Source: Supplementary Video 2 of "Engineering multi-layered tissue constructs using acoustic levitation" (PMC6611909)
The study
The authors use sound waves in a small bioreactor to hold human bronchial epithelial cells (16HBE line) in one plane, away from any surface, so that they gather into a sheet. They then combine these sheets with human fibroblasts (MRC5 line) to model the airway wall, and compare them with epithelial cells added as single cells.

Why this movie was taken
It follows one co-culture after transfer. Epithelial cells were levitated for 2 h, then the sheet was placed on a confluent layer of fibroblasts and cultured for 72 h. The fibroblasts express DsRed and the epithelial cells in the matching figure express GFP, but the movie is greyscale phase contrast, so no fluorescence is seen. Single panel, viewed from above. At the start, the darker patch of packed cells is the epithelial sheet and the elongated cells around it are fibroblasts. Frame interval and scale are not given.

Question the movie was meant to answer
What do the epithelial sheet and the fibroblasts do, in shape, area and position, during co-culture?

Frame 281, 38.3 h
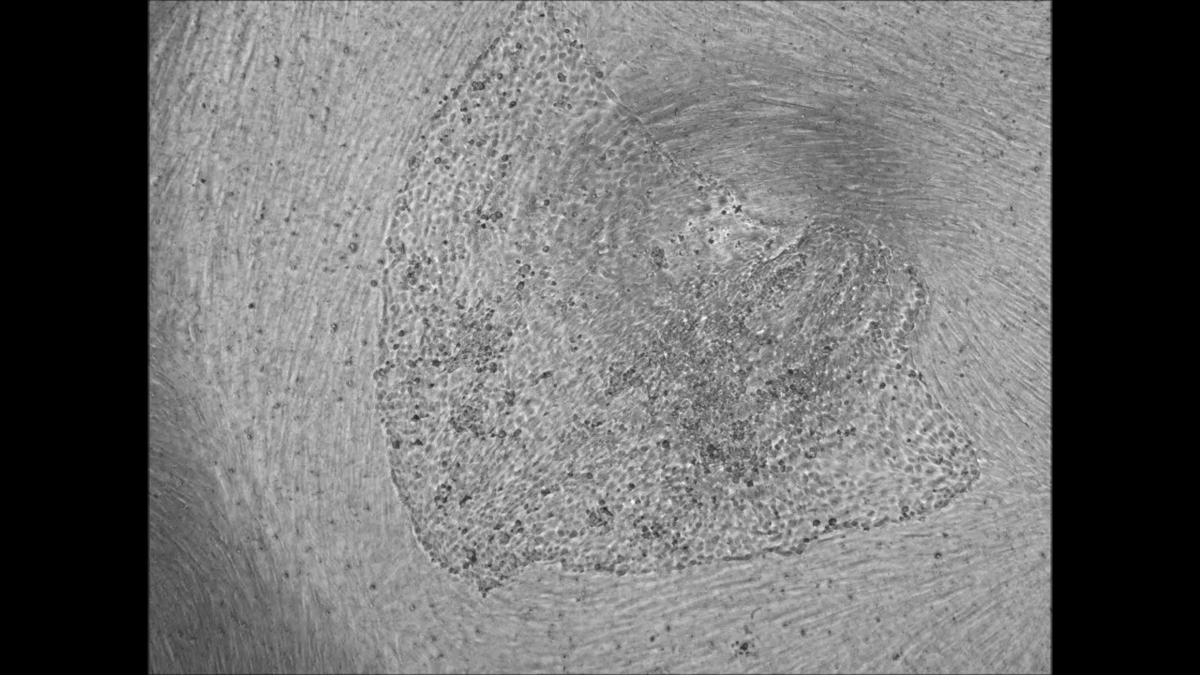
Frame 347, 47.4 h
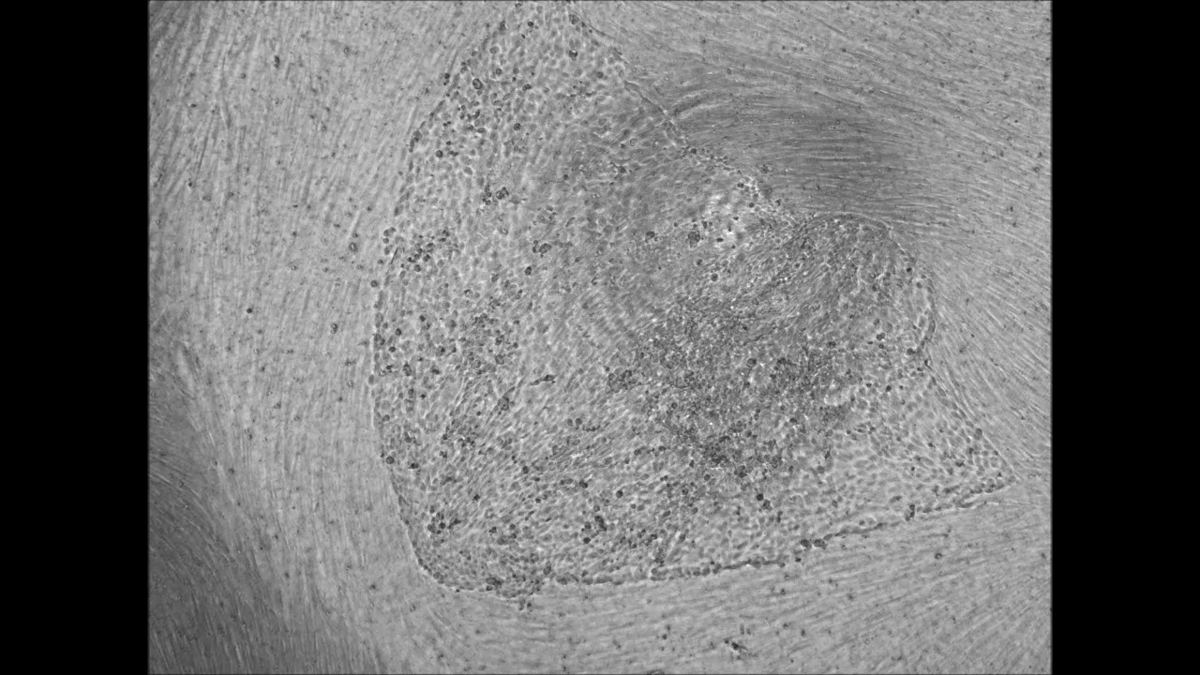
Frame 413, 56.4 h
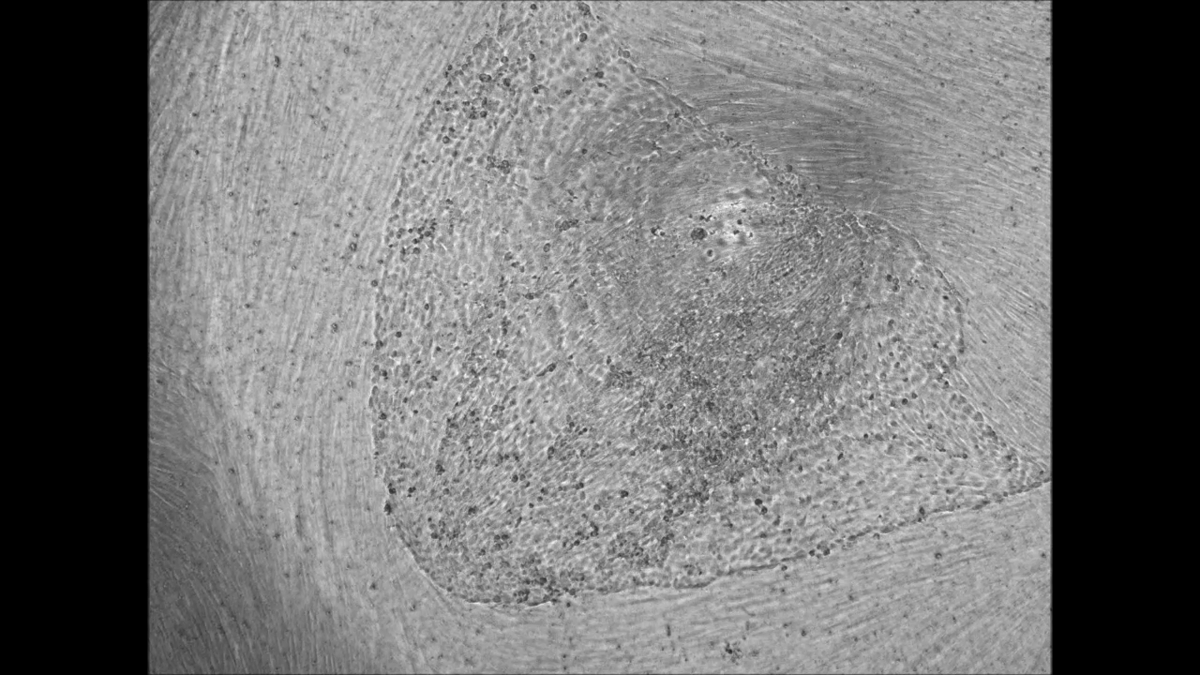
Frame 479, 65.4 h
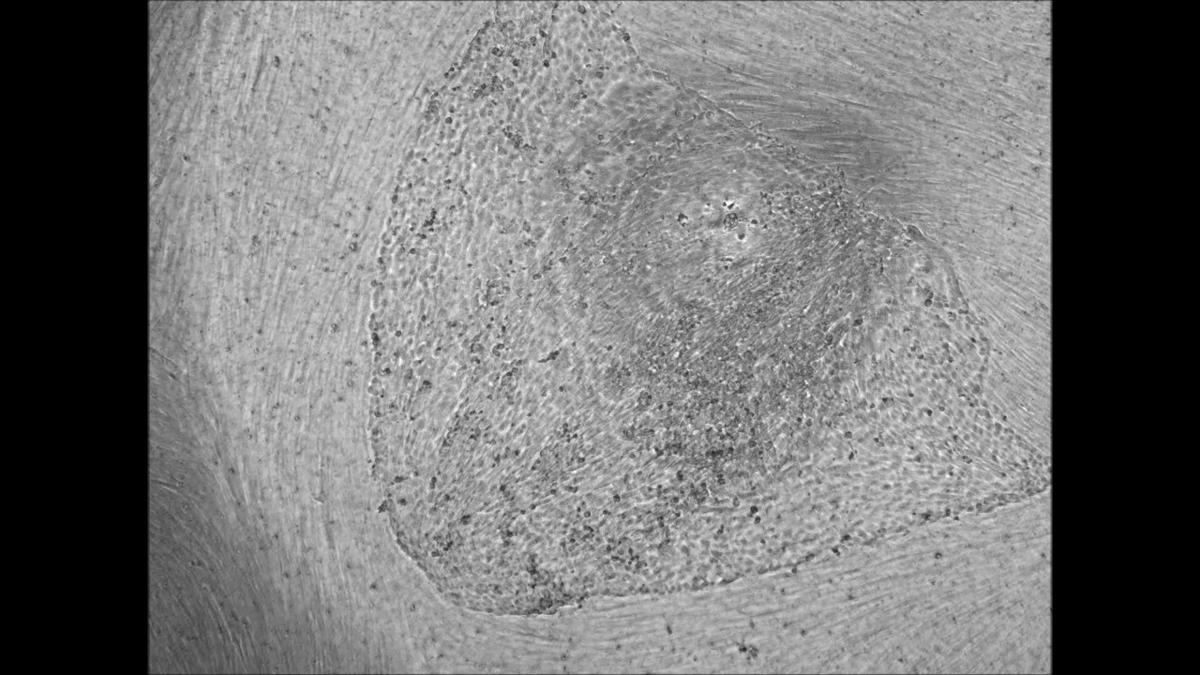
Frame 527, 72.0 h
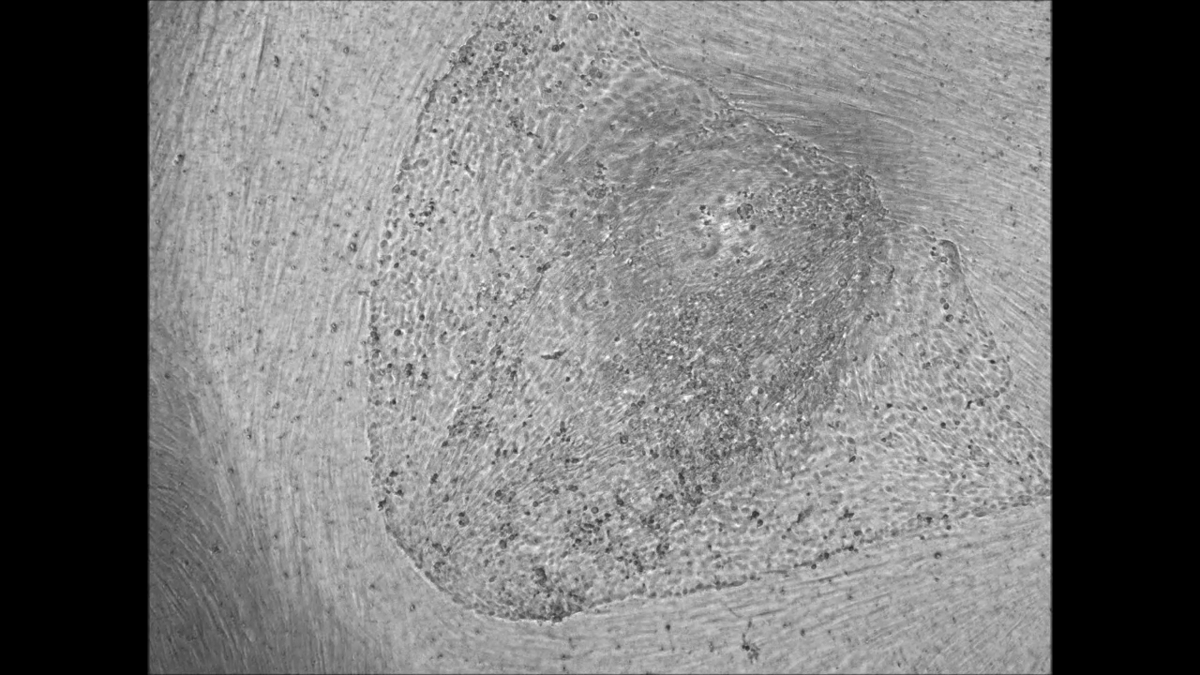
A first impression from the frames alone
A dark, dense disc centred on the fibroblast whorl becomes better defined late, with a sharp border against flat cobblestone. Frames: after about 55 h the dense region no longer looks like the remnant of the larger lobe alone. By 65-72 h dark, streaked tissue surrounds much of the pale centre, including flank first covered by the smaller lobe's flat sheet, and has a fairly sharp curved border on the larger-lobe side. If piled epithelium were only draining into the sheet, the dense region should fade and lose its edge. Inference: the fibroblasts beneath may be thickening or contracting into a mound, or epithelium may be recrowding on it, giving a composite condensation. Fibroblasts are known to build multilayers and contract matrix when crowded. This is an alternative to the notes' favoured reading of mainly piled epithelial cells.

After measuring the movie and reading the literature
Late dark disc mostly overlies the old fibroblast whorl
In one movie, the dark disc that stands out late lies largely where a fibroblast swirl and the packed epithelial patch were already dark early on, but it does deepen and sharpen somewhat after 55 hours for a reason the movie cannot settle.

What is missing comes first: there is no z-stack at the whorl, so which cells are thick there cannot be tested. Everything below concerns one whorl in one movie.

The first reader saw a dark disc around the whorl sharpen after about 55 h and proposed fibroblast thickening or epithelial recrowding. The disc is real, but most of its footprint is old. The bare fibroblast layer already had a pale centre and dark ring at frame 1. After correcting for rising illumination, 36% of the final dark, covered tissue was epithelial lobe at frame 60. Of the rest, then bare, 63% was already dark, against 9% of bare tissue that later became covered but not dark; brightness at the two times correlates at 0.61, and 0.83 beyond 90 px from the centre. The north-west flank is 0.82 of the reference both bare and covered.

The finding is not thereby erased. The edge step rises from 0.116 to 0.164 between frames 406 and 525, though broader contrast rises only from 0.146 to 0.150. With stricter thresholds, 28-41% of the dark area is new since 406 and only 26-35% of the formerly bare part was dark at frame 60. Bare tissue does not darken alongside, so lamp and focus are unlikely.

Does the edge belong to the moving epithelium? At 8 of 12 angles, surface texture at the edge drifted 8-52 px outward and outran it. At the other 4 nothing moved, and the edge wanders by up to about 30 px per angle (median change -2.5 px). So the eastern edge is probably not carried by the cells; the south-east is uninformative.

The rivals are weakened, not excluded. The bare side of the whorl shrank mainly before frame 281 and then held still, but fibroblasts under epithelium were not visible. Tissue flow at r=150 is slightly inward, then balanced (-0.22, +0.03 %/h), and grain density shows no consistent rise; division and height were not measured.

I put 65% on epithelium spread over a standing whorl, joined to the lobe remnant, as the cause of the disc's place and shape, and leave the late deepening unexplained. That the ring is a mound, or a raised Transwell membrane, is inference.

The paper shows both states in Fig 7a,b without comment; Figs 1 and 8 and the supplement do not address them. Denser or layered spindle cells at orientation defects are known. A z-stack through the whorl at 48 and 72 h would decide.

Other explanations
1. Late fibroblast thickening or contraction, about 15%. FOR: late deepening (28-41% new dark area at strict thresholds); bare halo half-radius at -45 deg shrank 201 to 169 px from frame 4 to 281. AGAINST: that precedes the finding; 406 to 525 it is 164 to 163 px (-45), 181 to 182 (-30), 185 to 181 (-15); bare fibroblasts move at most about 0.2 px per 1.37 h inward. This tests only the bare side, not fibroblasts under the epithelium.
2. Epithelial recrowding or taller epithelium on the whorl, about 15%. FOR: flow enters from W and leaves E; inflow before the window (-0.55±0.08 %/h at r=150, 300-350); fine/coarse texture ratio rises in S and E from 281 to 406. AGAINST: net divergence at r=150 is -0.22±0.04 %/h (406-465), then +0.03±0.04 (465-526); at r=190 it is outward, +0.09 and +0.19. Grain density shows no consistent rise (disc E 72 to 66, S 73 to 75, W 64 to 61 per 10^4 px); grain is not a cell count. Division and height changes are untested.
3. Remaining piled epithelium alone, about 3%. FOR: 36% of the covered dark area was lobe at frame 60. AGAINST: NW, W and NE ring dark before coverage.
4. Illumination, focus or drift, about 2%. AGAINST: normalised controls, stable detail.

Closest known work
Nearest opened: PMC10372565 (passages): fibroblasts on ridges are denser at +1 defects without large-scale migration; it cites mounds at +1 defects in other cells. Same: dense fibroblasts at a whorl-like defect. Differs: imposed pattern, no epithelium. PMC10019763 (passages): myoblast sheets bilayer at stationary +1/2 defects; it cites human embryonic lung fibroblast multilayering (Elsdale and Foley 1969). Differs: defect type, no epithelium. PMC6611909 (source, passages and figures): same field, disc visible but unremarked. PMC2107743 and PMC7612693 could not be opened. PMC8478414 (abstract only): confined fibroblasts condensing. My searches found no paper on epithelium spreading over a fibroblast whorl. What is left as new: only the modest late deepening and edge sharpening over one covered whorl, cause unknown.

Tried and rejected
First edge-sharpness calculation stuck at its inner limit (radius always 115), redone in a check. My first statement that cells drift outward past a still edge was too broad: per angle it holds at 8 of 12 and the edge wanders. The 78% early-dark figure mixed lobe and bare whorl; split and threshold-tested in a check. Texture-ratio maps and single-patch grain size too noisy to prove crowding. Tracking recovered an imposed shift of (1.5, -2.3) as (1.44, -2.17). Video 3 as replicate rejected: no bare reference.

